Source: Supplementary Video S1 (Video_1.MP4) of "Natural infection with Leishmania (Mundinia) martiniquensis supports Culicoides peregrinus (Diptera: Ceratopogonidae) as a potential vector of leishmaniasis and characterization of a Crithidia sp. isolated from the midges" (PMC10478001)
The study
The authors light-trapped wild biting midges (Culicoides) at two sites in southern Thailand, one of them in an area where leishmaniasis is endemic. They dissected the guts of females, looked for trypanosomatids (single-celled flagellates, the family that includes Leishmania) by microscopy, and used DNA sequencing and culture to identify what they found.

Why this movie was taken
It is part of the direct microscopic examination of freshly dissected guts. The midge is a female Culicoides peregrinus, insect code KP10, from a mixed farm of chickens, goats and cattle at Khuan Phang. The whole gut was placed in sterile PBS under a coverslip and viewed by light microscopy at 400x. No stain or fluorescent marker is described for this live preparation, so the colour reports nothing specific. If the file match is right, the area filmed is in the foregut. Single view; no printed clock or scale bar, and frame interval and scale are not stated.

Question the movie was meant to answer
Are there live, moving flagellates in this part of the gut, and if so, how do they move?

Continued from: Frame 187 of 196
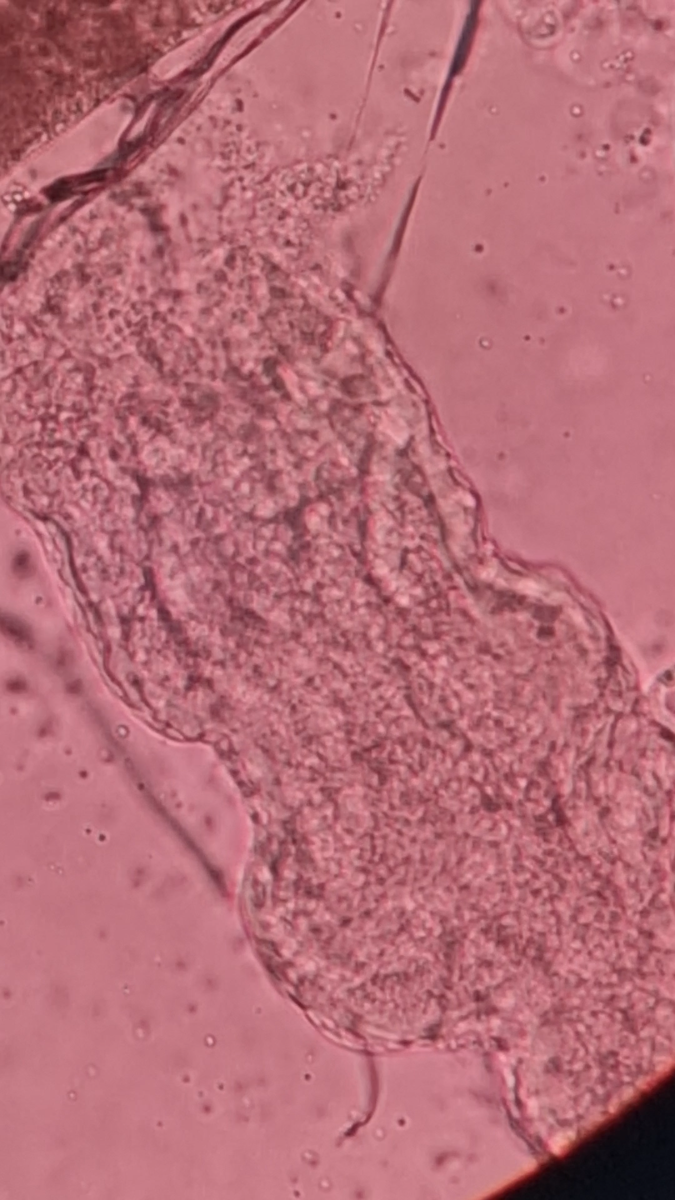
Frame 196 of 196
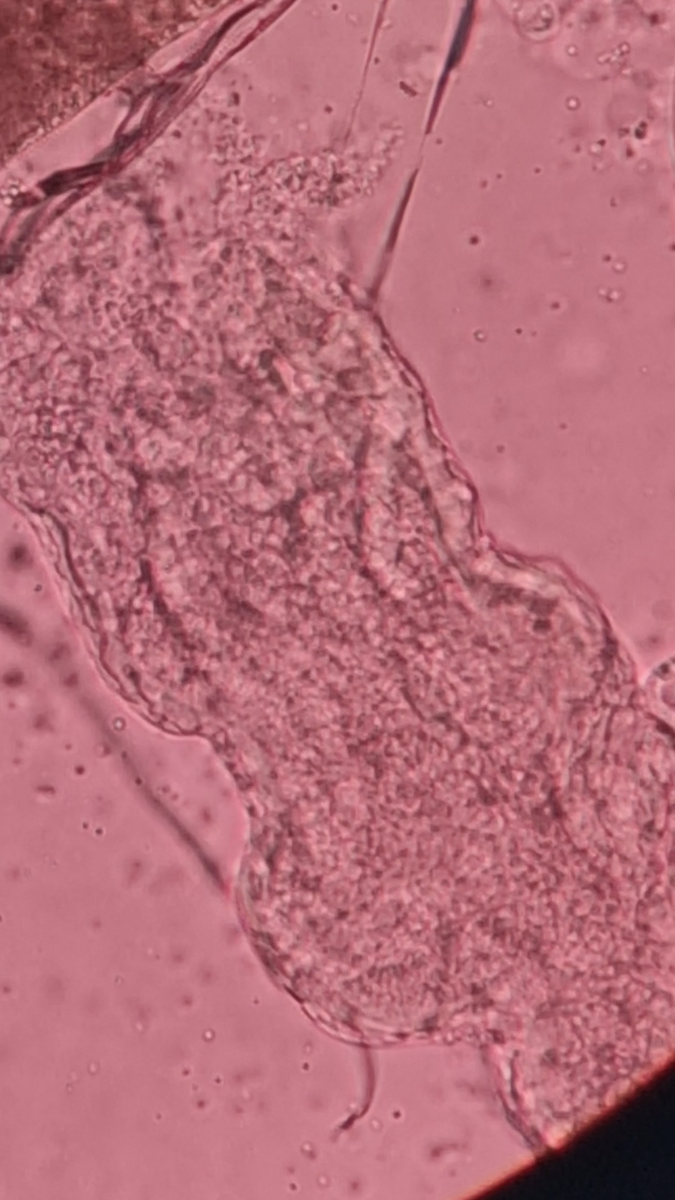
The gut ends the movie as slack as it began, but its pockets are still stirring. Between the folds, the striped and spotted pattern seen shortly before gives way to a slim dark line lying slantwise, and the pocket beside the pale fold changes as well. These are the only places where contents move relative to their surroundings, and they have done so in every interval. Confined live flagellates are a reasonable reading. It is not proved, because the grains move no farther per frame than lifeless specks in the saline, and no flagellum or single bending body can be followed.

The rest is still. At the frayed end the dark-rimmed bodies, pale folds and loose grains keep the same neighbours, the bodies beyond the last constriction hold their places, and the comb-like patch remains fixed, so it is a candidate for attached cells, cuticular spines or muscle striations. No swimmer appears in the saline. Leishmania flagella in culture beat at about 20-25 Hz in forward swimming [PMC7595685], probably too fast to read frame by frame here.

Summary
The gut is a muscular tube that carries meals inward; trypanosomatids persist there by swimming or, in sand flies, by anchoring to the cuticle lining. Times can only be given as frames. From frame 1 to 196 the dissected gut stays slack: its constrictions keep their shape and no peristalsis appears. The slow shared shift is mostly the view moving, since the edge of the microscope field shifts with the gut. Most contents are still: the frayed end and the comb-like patch in the far lobe keep their arrangement. Movement is confined to a few small, rounded pockets, mainly two between the internal folds, with others near where the side wall fades and in the far lobe. There, grains and slender dark lines rearrange in every interval, usually three to ten times more than in the surrounding gut. Beyond the last constriction, the contents darken and pale around frames 60-84 and 107-119 but return to the same patterns, so that change is optical. Saline specks wander separately, as particles jiggled by thermal motion do, and none swims.

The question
The movie answers in part. Something moves inside the gut: the contents of the pockets shift from frame to frame at frames 10-15, 66-74, 98-104, 128-151 and 182-196, while neighbouring folds hold still, so focus, compression and shift of the view do not explain it. If these are flagellates, they turn or wriggle in place, crowded and confined, without swimming away. But their grains step no farther per frame than the lifeless specks in the saline, so loose granules jiggling in fluid-filled cells would look much the same. No flagellum or single bending body can be followed. There is no sign of free swimmers in the saline, or of vigorous stirring in the loose material at the frayed end. Live flagellates are therefore plausible in the pockets but not proved, and their identity cannot be told from shape here.

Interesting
The restless pockets keep their outlines while their contents move. They could be clusters of flagellates between folds, or swollen gut cells with dancing granules; I cannot separate these. Fast phase contrast would reveal beating, and a poison that stops flagella but not thermal motion would distinguish them. Staining and sequencing material from a pocket would identify it.

The comb-like patch keeps its row order and does not move more than nearby gut. It could be nearly still anchored flagellates, cuticular spines or striated muscle; the stillness favours host structures slightly. Electron microscopy would show attachment plaques or cuticle, and uninfected guts would show whether it is normal anatomy.

A rounded, clear-rimmed body with dark inclusions lies against the outer wall and stays with it as closely as the wall stays with itself, so it is probably attached. A haemocyte, fat-body cell or bubble is likeliest. A haemosporidian oocyst is a remote guess: some Culicoides transmit avian parasites and this farm kept chickens, but oocysts form on the midgut. DNA staining and PCR would test this.

A short, straight rod lies in the saline beside the strand joined to the gut. It does not bend or travel. A dark, round speck beside it stays separate until about frame 94, then reaches its end and makes the pair look hooked from frame 96 to 180, before fading. The speck may be a second rod seen end-on that tipped over. Bacteria or debris are likely; confidence is low. Gram stain and 16S sequencing would help.

